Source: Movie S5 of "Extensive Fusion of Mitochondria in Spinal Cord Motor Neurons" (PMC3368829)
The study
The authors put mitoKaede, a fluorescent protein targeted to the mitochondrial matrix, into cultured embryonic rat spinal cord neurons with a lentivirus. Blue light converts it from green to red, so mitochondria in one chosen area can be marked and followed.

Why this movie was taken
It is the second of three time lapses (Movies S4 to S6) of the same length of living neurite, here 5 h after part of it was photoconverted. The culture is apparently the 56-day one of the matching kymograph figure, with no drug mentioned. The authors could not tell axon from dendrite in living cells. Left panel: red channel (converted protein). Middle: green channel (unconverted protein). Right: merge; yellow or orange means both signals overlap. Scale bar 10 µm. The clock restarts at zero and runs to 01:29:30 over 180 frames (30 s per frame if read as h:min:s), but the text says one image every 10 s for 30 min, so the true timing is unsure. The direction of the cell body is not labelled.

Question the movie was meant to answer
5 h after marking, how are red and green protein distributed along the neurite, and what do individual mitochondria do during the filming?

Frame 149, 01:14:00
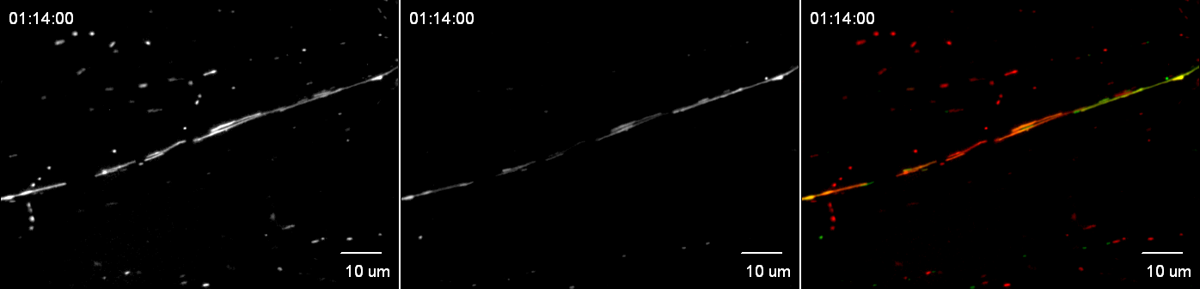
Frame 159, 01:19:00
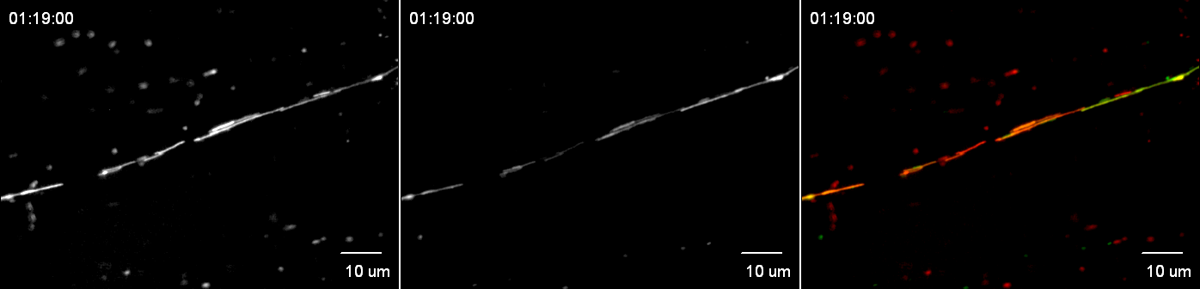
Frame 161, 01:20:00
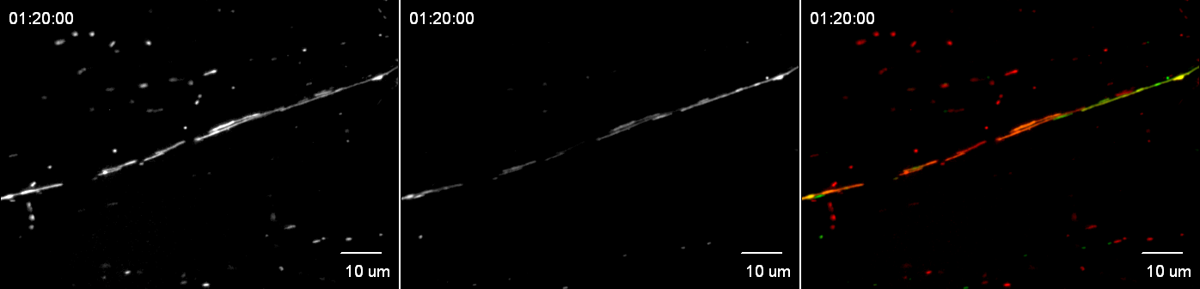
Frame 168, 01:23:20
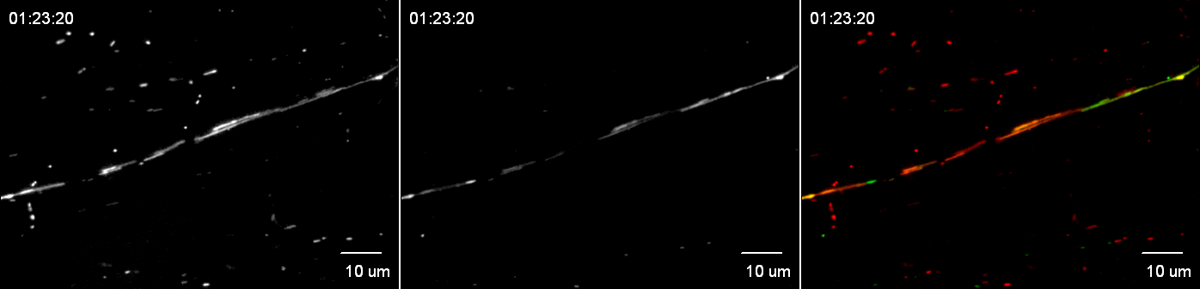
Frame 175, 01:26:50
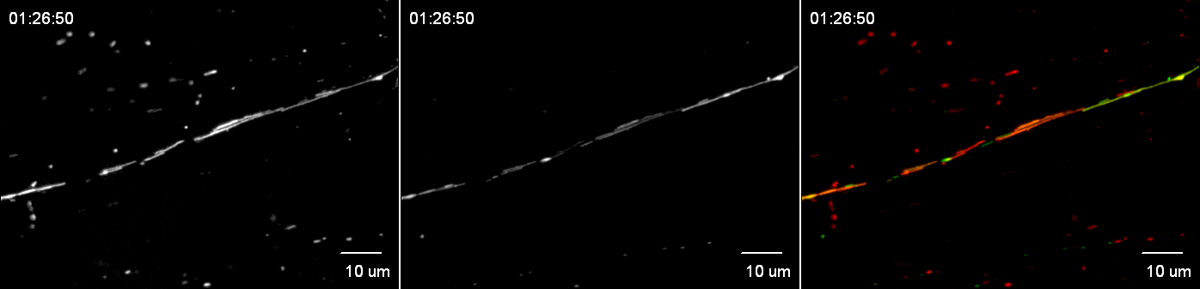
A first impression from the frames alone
Two long-stationary converted mitochondria beside the neurite appear to join. Frames: three small spots sit in a row above the far long thread for about 76 min by the clock, the lower two roughly 2-3 µm apart. They are still separate at frame 154. By frame 159 the middle spot is gone and the lower one is elongated, and from frame 161 to the end it is a short rod or tight pair. The notes do not mention this. Inference: one moved to the other and docked end to end or fused. Both are converted, so this assay cannot show matrix mixing. It supports these spots being live mitochondria rather than debris, and shows that encounters between converted mitochondria are invisible to a two-colour test.

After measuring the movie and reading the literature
Two mitochondria dock; mixing is not shown
Beside the filmed neurite, one small marked body, probably a mitochondrion, slides about 1.6 micrometres and settles against its larger neighbour, and the movie shows them touching and staying together but does not show that they fuse.

The first reader saw correctly that two small converted bodies beside the neurite come together. The red channel, frame by frame, shows the middle spot B moving to the lower spot A over frames 155-158; frame 159, where the reader first noticed it, is out of focus. The two were about 2.9 µm apart for most of the film. B approached to 1.7 µm at frame 144, withdrew to 2.6 µm, then went in and stayed at 0.75 µm until the end. The third spot kept its place and brightness, so drift, focus and splicing do not explain it. This is one event in one pair.

The reader asked whether the rod carries the light of one spot or two. Fits give two: A plus B was about 4330 units before and 4740 after, against about 2900-3300 for A alone. A is clipped in one or two pixels, and the raw sum rose by 23%, so the balance is approximate. After joining, the lobes take more correlated steps than before.

Docking or fusion is not settled. Both bodies are red, I had no positive control for mixing in bodies this small, and the dip between the lobes is shallow. Weak signs favour docking: A carries faint green and B none, the green stays on the A lobe, and the red lobes keep their 2:1 ratio. A constricted fused body could keep unequal lobes, and the green lies close to black clipping.

The 21 h movie is suggestive only. A two-lobed red body without green sits in the corresponding place, with a clear dip in about half of the frames. Two tests of spot matching failed to beat chance, and the lobe ratio is reversed, which would suit later redistribution of content if it is the same pair. In one column below the neurite, red bodies join and part, and a small body leaves at about the brightness it had before. Contact can therefore be reversible there.

Spot colour follows the converted zone at 0 h, so the bodies very likely hold mitoKaede. Movement does not show that they are healthy, and the paper warns that excess light makes spherical mitochondria that do not fuse.

The source paper neither describes nor plots this event; Figure 4 follows the main neurite. The behaviour is expected: in cultured cortical neurons about one contact in fourteen leads to fusion, and contact without matrix exchange is documented. What remains is one example of a known behaviour, and a caution that joining seen in one colour is not fusion. Cause and mechanism are untested.

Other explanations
1. Fusion into one constricted mitochondrion (about 25%). For: conserved total, fixed 0.75 µm spacing, joint motion, shallow dip; if the S6 doublet is the same pair, its reversed lobe ratio (about 1550 to 2480) suggests that content was redistributed later. Against: in S5 lobe brightness and green stay unequal, though a fused dumbbell could also have unequal lobes.
2. Side-by-side overlap of bodies in two different processes (about 5%). For: widefield projection. Against: they lie in one row with C, and spacing and angle then stay fixed (0.75±0.04 µm, 44-45 degrees).
3. Debris, autofluorescent granules, or rounded or degraded mitochondria (about 15% that at least one is not a healthy mitochondrion; overlaps with the others). For: round, red-only, and the S6 doublet still has no green at 21 h. Against: background colour follows the converted zone in S4, and A has faint green. Movement alone does not prove a living mitochondrion.
4. B pulled by movement of the process rather than by transport (about 10%, compatible with docking). For: back-and-forth excursion at 141-153. Against: A and C did not shift with it.
5. Focus, drift or splice artefact (below 2%): excluded by the continuous track and steady C.

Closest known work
Nearest: PMC4798454 (opened; a meeting abstract). In cultured cortical neurons only one in every 14th contact between mitochondria results in fusion. Same: neuronal contacts usually without fusion. Left as new here: only one further example, in another neuron type, with fusion unproven either way.
PMC3981180 (opened in passages): contiguous mitochondria can couple electrically without exchanging matrix protein. Same: contact without mixing. Differs: pH and potential probes; potential not measured here.
PMC4705540 (opened in passages): stationary and moving mitochondria in fly larval axons fuse and divide regularly; 27 of 35 events were between a stationary and a moving one. Same: joining to a stationary organelle, seen in one colour. Differs: there it is scored as fusion.
PMC4929004 (opened in passages): purified yeast mitochondria form mitofusin docked intermediates. Differs: in vitro.
PMC3368829 (source, opened): fusion in the same culture, not this event.
PMC2771091 (kiss-and-run) and PMC2686401 were not available.

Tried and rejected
- Raw aperture sum for intensity: rose from 4217 to 5195, so not conserved as measured; probably inflated because faint edges clipped to black are lifted when spots overlap. Replaced by clip-aware fits, which still rise by about 9%, within scatter.
- Merged panel as an unsaturated copy of red: same scaling, no gain.
- Matching spots between S5, S4 and S6: an affine fit and a rigid scan did not beat chance.
- Dip depth as proof of two bodies in S5: too shallow after frame 157.
- Counting S6 joins from the number of bodies: it changes 22 times, but some changes are defocus or threshold crossings, so only the one sequence at frames 45-75 is used.
- Reading 'three spots' as the column below the neurite: that column does not change in this way.

